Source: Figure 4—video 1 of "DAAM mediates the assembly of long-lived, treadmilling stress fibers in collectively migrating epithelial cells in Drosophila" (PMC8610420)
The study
The authors use the Drosophila egg chamber, in which a follicular epithelium surrounds the germ cells and its cells migrate collectively, basal surface against a stationary basement membrane. They film stress fibers (bundles of actin and myosin) and the integrin-based adhesions that attach them to that membrane, and test what controls them.

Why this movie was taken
It is part of the basic description of adhesions in migrating cells, without drug or RNAi. It shows a field of follicle cells at the basal surface of a living, dissected stage 7 egg chamber. All cells express MRLC-mCh (magenta), myosin regulatory light chain, which marks stress fibers. Only some cells express UAS-Pax-GFP (cyan), the adhesion protein paxillin, driven patchily by da-Gal4 so that individual cells can be told apart. Single panel, single plane, near-TIRF microscopy, one frame every 10 s, 0 to 60 min on the printed clock. Image rotated 14 degrees. Scale bar 5 µm.

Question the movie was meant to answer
How do the adhesions and the myosin of stress fibers behave over time as the cells migrate?

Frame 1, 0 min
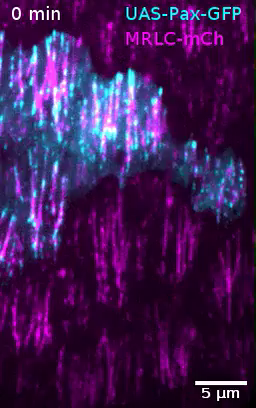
The basal surface of the follicular epithelium is caught here with its contractile machinery assembled and aligned. Each cell carries an array of near-parallel stress fibers, seen as discontinuous streaks of MRLC because myosin II is concentrated in clusters along the actin. Integrins tie these bundles to the basement membrane, and paxillin on their cytoplasmic side marks the adhesions. In other work on these egg chambers, fibers lie along the direction of collective migration, and lamellipodia at each cell's front help drive movement over the stationary matrix, which rotates the whole chamber [PMC9576270]. Adhesions must therefore hold tension yet allow the cell to advance, and the movie asks how they and the myosin are kept, remodelled or lost as that happens.

Only a patch of cells expresses Pax-GFP, so its borders against non-expressing neighbours, which still show MRLC fibers, reveal individual cell edges. Paxillin forms elongated spots at fiber ends and also along their length, suggesting that a fiber is anchored at several points. The two ends of a cell differ. Along the upper margins, large adhesions sit close to the cell edge. In the central cell's lower margin, an apron of diffuse paxillin with few adhesions extends beyond most fiber ends, as a lamellipodium would, so the lower side may be the front. One still image cannot establish direction or turnover.

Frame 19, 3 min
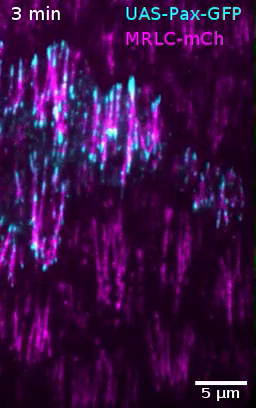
The cells are probably migrating downward, with each stress fiber shortening at one end while it is re-anchored at the other. Along the upper margins, paxillin-marked fiber ends retreat by about 0.5-1 µm, steadily over the 3 min, while paxillin clusters midway along the fibers shift by about 0.1 µm. At the lower end of the cell at lower left, adhesions and MRLC now reach farther down. The lower side is therefore probably the front, and the large upper adhesions are rear anchors being drawn in. The internal adhesions probably hold the fiber to the matrix meanwhile, so it persists as its ends are remodelled. A small whole-chamber shift could contribute, but would not make the ends move more than the middle.

Diffuse paxillin falls by about 80% in the first 2 min while adhesions stand out as strongly as before and MRLC hardly changes. Bleaching alone should also have dimmed adhesions that exchange with the same pool, so the imaging plane probably settled closer to the basal membrane; the fall does not show recruitment from the cytoplasm.

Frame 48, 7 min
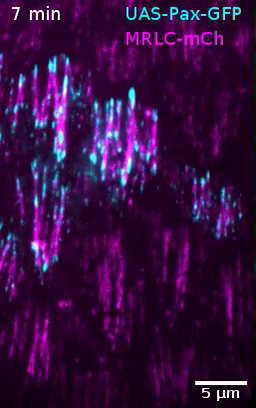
The stress fibers are shortening at the rear and probably extending at the front, so each is renewed along its length while its middle stays anchored. In the central Pax-GFP cell, the rear adhesions slide forward about 1 µm at a fairly steady pace while midway paxillin clusters barely move. The rear segment between them contracts from roughly 4.5 to 3.5 µm, ruling out simple whole-chamber drift. The largest rear adhesion keeps its shape as it slides, so it is probably dragged along by myosin tension, its paxillin exchanging underneath, rather than released and rebuilt.

At the front, paxillin spots sharpen below the fixed adhesions of the upper left cell, and MRLC reaches farther down in the central and lower left cells. New adhesions probably form there and become internal as the cell passes over them. The small cell at right loses scattered rear paxillin while its adhesions extend forward. This strengthens the downward direction.

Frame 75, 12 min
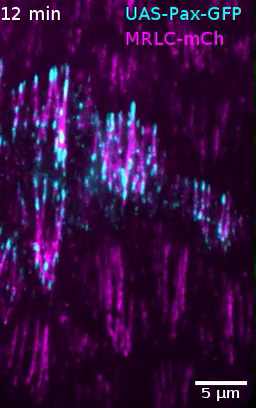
The stress fibers are now effectively treadmilling over the basement membrane, their fronts extending about as fast as their rears are drawn in. In the lower left Pax-GFP cell, both ends advance downward by roughly 1.5 µm in 5 min (about 0.3 µm/min), so the fibers move on with little change in length. The bright adhesion near its leading end stays in place and dims while new paxillin spots appear ahead of it. This supports the earlier idea that front adhesions become internal ones as the cell passes over them.

The central cell also gains about 1 µm or slightly more at the front of most fibers, where its main adhesion elongates and new ones sharpen beside it, while its rear adhesions slide forward about 1.4 µm. Its internal adhesions are temporary: the row midway along the fibers holds its position, then fades from about 10 min as the rear adhesions close in. Neighbouring adhesions stay bright, so disassembly is more likely than bleaching. The large rear adhesion keeps sliding as a unit.

The upper left cell is less balanced: its rear advances about 1 µm, but its main front cluster stays fixed with only slight extension beyond it, so neighbouring cells renew their fibers at different rates.

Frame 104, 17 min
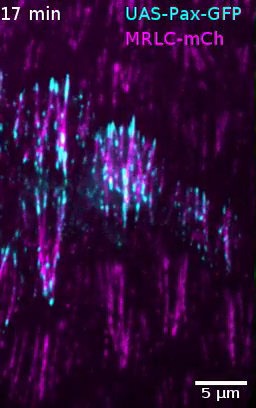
The central Pax-GFP cell now takes a larger step forward at its front. Its rear adhesions keep sliding forward, by about 1.3 µm, while paxillin-marked fiber tips advance about 2-2.5 µm, so the fibers lengthen slightly. Faint paxillin spots ahead of the old front multiply from about 13-14 min and sharpen over the next minutes. The bright former front adhesion stays in place and is becoming internal, as predicted. The likely sequence is that protrusion seeds small adhesions, and actomyosin connected to them strengthens them under tension.

The small cell at right also extends forward by about 2 µm while its bright front cluster dims in place. Neighbours without Pax-GFP shift both ends of their MRLC fibers forward by about 1.5 µm, so this renewal does not depend on the overexpressed paxillin.

The upper left cell still lags: its rear closes in by about 1 µm on a fixed front cluster with little growth beyond it, so its fibers keep shortening.

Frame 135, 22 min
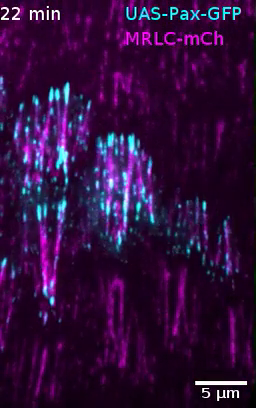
The stress fibers are drawn in steadily at the rear but rebuilt at the front in steps, so the balanced treadmilling described at 12 min holds only as an average. Rear adhesions of the Pax-GFP cells keep sliding forward by about 1-1.5 µm, and the MRLC fibers of non-expressing cells below the central cell also lose about 1 µm at the rear with little front growth, so those fibers shorten.

In the central cell, the faint paxillin ahead of the old front sharpens at 19-21 min into distinct adhesions about 2 µm farther forward, and MRLC fills in behind them. The long former front adhesion stays fixed and is now internal. Adhesion assembly therefore seems to precede myosin-rich fiber extension.

The lower left cell pauses: its front adhesion stays put until about 20 min, when small paxillin spots with some MRLC appear more than 1 µm beyond it. A fresh protrusion probably seeded them. The upper left cell also gains a few spots ahead of its fixed front cluster, perhaps ending its lag.

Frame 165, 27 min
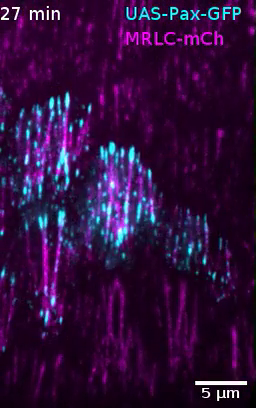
The front-extension steps are now visible in several cells, while rear retraction continues at its steady pace. Rear adhesions of the three main Pax-GFP cells slide forward by about 1 µm again. In the central cell they close on a midway paxillin cluster that hardly moves, so the fiber shortens behind a fixed anchor.

In the lower left cell, the spots first seen at 20-22 min brighten into distinct adhesions, MRLC extends to them, and a fainter spot appears farther ahead. The upper left cell's X-shaped front cluster stays fixed while adhesions ahead of it strengthen and MRLC fills in, supporting the end of its lag.

The central cell is at an earlier step: its front adhesion thickens in place, and from about 25 min diffuse paxillin spreads just over 1 µm beyond it with few spots. This is probably a lamellipodium not yet anchored, consistent with protrusion before adhesion assembly. Non-expressing neighbours below also regain front MRLC, so their earlier shortening was a pause.

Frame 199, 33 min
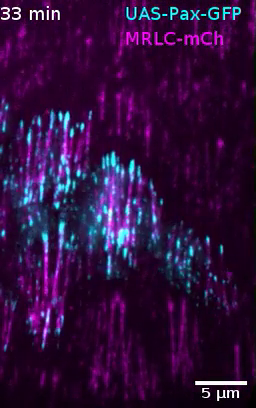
The central cell now anchors the protrusion it sent out earlier. The diffuse paxillin ahead of its front gives way, from about 31 min, to an elongated adhesion with some MRLC, while the old front adhesion stays bright behind it. This supports the order of protrusion, adhesion assembly, then myosin arrival; the elongation probably reflects growth under tension.

Older anchors are meanwhile dismantled inside the cells. In the central cell, the bright midway cluster, almost still until now, creeps forward by about 0.6 µm as it fades from about 30 min with the rear adhesions approaching. Its grip on the matrix is probably slipping under load as it disassembles. The upper left cell's X-shaped former front cluster also dims and breaks into smaller spots while adhesions farther forward strengthen, so load probably passes to the newer anchors.

Rear adhesions of the three main cells keep sliding forward, by about 1-1.7 µm. The small cell at right advances at both ends, whereas non-expressing neighbours below mainly shorten at the rear, so cells remain out of step in front extension.

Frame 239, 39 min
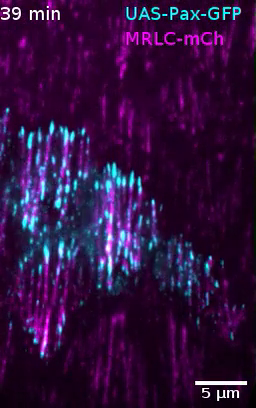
The upper left cell now takes a clear forward step, while the central cell loads the protrusion it anchored earlier. Ahead of the upper left cell's left-hand fibers, paxillin spots already present at about 33 min grow by about 35 min into distinct adhesions roughly 2 µm beyond the former front, and MRLC fills in behind them. Its right-hand front adhesion stays put as the old X-shaped cluster breaks up further, so fibers within one cell need not extend together. In the central cell, MRLC spreads to the front adhesion as the former front cluster splits and dims, consistent with load passing forward. Small spots and diffuse paxillin then appear ahead, probably the next step.

The central cell also strengthens an internal adhesion close to its rear: paxillin brightens there, almost without moving, from about 36 min. Internal anchors can therefore gain paxillin late, perhaps as tension shifts, rather than only fading after the front passes.

Rear adhesions of the three main cells slide forward another 1-1.5 µm. The lower left front gains somewhat less, so its fibers shorten slightly.

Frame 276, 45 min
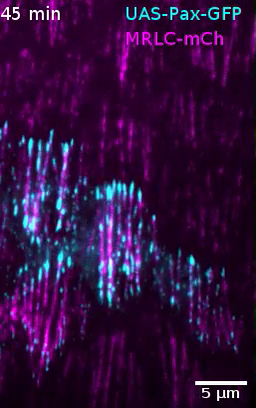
The central cell is handing its rear anchorage to an anchor that formed farther inside the cell. Its trailing adhesions slide forward by about 1.3 µm and close on the internal adhesion that brightened after 36 min, which shifts about 0.6 µm, mostly after 42 min. By 45 min they form nearly one row, so some internal adhesions become rear anchors instead of fading. That one probably starts to slide as rear tension reaches it.

At this cell's front, diffuse paxillin gives way from about 42 min to adhesions roughly 1 µm farther forward, and a second MRLC-rich fiber strengthens beside the main one, completing the predicted step.

In the upper left cell, the lagging right-hand fiber gains an adhesion about 2 µm ahead of its fixed front one, while the left-hand adhesions hold. Its rightmost rear adhesions fragment and largely vanish, so rear anchors can also disassemble instead of always sliding. The lower left front dims as small spots appear ahead. MRLC rises abruptly on this cell's left flank from about 45 min and roughly doubles within a minute, with faint paxillin appearing there too. This may be a local contraction, or the flank spreading onto the matrix within the imaged layer.

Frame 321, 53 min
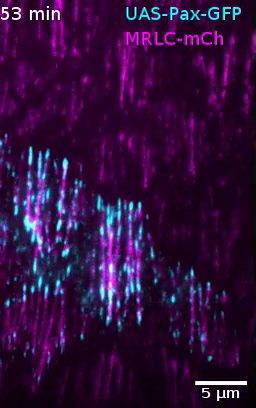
The central cell's new rear anchor has taken over the load, and myosin tension is now probably drawing it in. The internal adhesion that earlier hardly moved slides forward by roughly 1.5-2 µm with the rest of the trailing row, supporting the idea that internal anchors can become sliding rear ones. At this cell's front, diffuse paxillin spreads ahead at about 48-49 min, distinct adhesions form by 50 min, and MRLC then fills in. The fibers gain about 2 µm, repeating the order of protrusion, adhesion and myosin.

The lower left cell instead shortens: its rear adhesions move forward by nearly 2 µm, its front by less than 1 µm. MRLC on its left flank peaks at about 46 min and falls most of the way back by 50 min, so that buildup was transient. It leaves something lasting: two adhesions about 3.5 µm apart brighten there by 47 min and stay, with thin MRLC streaks between them. The cell has probably anchored short fibers at its flank. Its rear does not clearly speed up with the pulse, so the movie does not show that the pulse drew the rear in.

The upper left cell's right-hand side gains another adhesion from about 50 min, over 2 µm beyond a fixed anchor, while its rear continues sliding.

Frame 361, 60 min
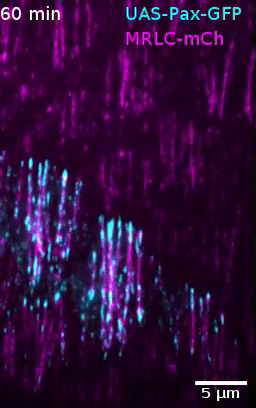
The central cell is now building up a fiber beside its existing array, as well as treadmilling the old ones. On its left flank, where paxillin was mostly diffuse, two adhesions about 3-4 µm apart sharpen from about 55-56 min, with MRLC linking them. As on the lower left cell's flank, new anchorage can therefore arise at the cell's side; myosin probably gathers on existing faint actin and tension strengthens both anchors, since weak MRLC was already there.

This cell's rear adhesions slide forward about 1.7 µm. Its left and middle fibers gain up to 3 µm at the front, through spots that appear at about 55-56 min and then fill with MRLC, while the right-hand front adhesion stays fixed. Extension thus remains set fiber by fiber.

The small cell at right mainly shortens: its rear advances nearly 2 µm, scattered paxillin disappears, and its front hardly gains. One of its sliding rear adhesions is an anchor that had crept only about 1 µm from 23 to 48 min, a second case of a held anchor becoming a moving rear one. The upper left cell draws in its rear about 1 µm and the lower left cell 1.5-2 µm. After an hour, continuous rear sliding and stepwise front assembly still renew the fibers while the cells migrate.

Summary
The follicle cells migrate over a stationary basement membrane while their stress fibers persist by being remade at the front and drawn in at the rear. Over 60 min, paxillin-marked rear adhesions of the upper left, lower left and central cells moved forward about 11-14 µm (roughly 0.2 µm/min), farther than the fibers' initial 8-10 µm length. The fiber arrays therefore came to lie over entirely new matrix.

Front growth was stepwise. Diffuse paxillin, probably in a lamellipodium, spread ahead, adhesions condensed, and MRLC then filled in (central cell, 25-33 and 48-53 min). Across the central cell's new front sites, paxillin typically led MRLC by about 1-2.5 min. The former front adhesions stayed in place and became internal as the cell passed over them (12-17 min). Some then faded, in place at 10-12 min or while creeping forward about 0.6 µm at 28-33 min. Another brightened after 36 min, joined the rear row by 45 min and then slid. In the small cell at right, an anchor that crept only about 1 µm from 23 to 48 min slid more than 2 µm in the last 10 min. Growth and retraction did not always match: the central array lengthened from about 8-10 to 11-13 µm, while the lower left array paused and shortened at times.

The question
The movie answers this clearly at the level of behavior. Rear adhesions slide forward, internal ones stay nearly fixed on the matrix until they fade or join the rear, and new ones appear ahead of older front adhesions. Myosin remains along the fibers and extends to the new anchors, so fibers treadmill as the cells move. The 0, 12, 27, 39 and 60 min frames show the net advance; 12-17 and 25-33 min show front renewal, and 36-53 min an internal anchor becoming a rear one.

The mechanism is answered only partly. Actin, protrusions, tension and molecular exchange are not measured, and some fibers are replaced or added, so the lifetime of each individual fiber remains uncertain.

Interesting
1. Internal adhesions have different fates: some fade, while others persist or strengthen and become rear anchors. Load or local integrin supply may decide. The fates are clear, the cause is a guess. Severing fibers by laser in front of or behind an internal adhesion, while imaging paxillin and a tension sensor, would test it.

2. Neighboring fibers in one cell extend at different times (upper left cell: left-hand fibers from about 33 min, right-hand ones from about 40 min), although rear sliding is steadier. Protrusion may be controlled locally and retraction by shared contractility. I am confident of the asynchrony, less so of the explanation. Labelling actin and a membrane marker, then locally activating Rac or inhibiting Rho kinase, would separate the two.

3. Two cells gained anchored MRLC streaks at a flank: the lower left cell after a brief MRLC surge at 45-49 min, and the central cell around 55-56 min. They may be widening their contractile arrays as their basal shape changes. The new adhesions are clear; whether the fibers are new is less sure, since weak MRLC was already present in the central cell and a flank spreading into the imaged layer could look similar. Whole-cell outlines and an actin label would distinguish new assembly from myosin loading an existing bundle.

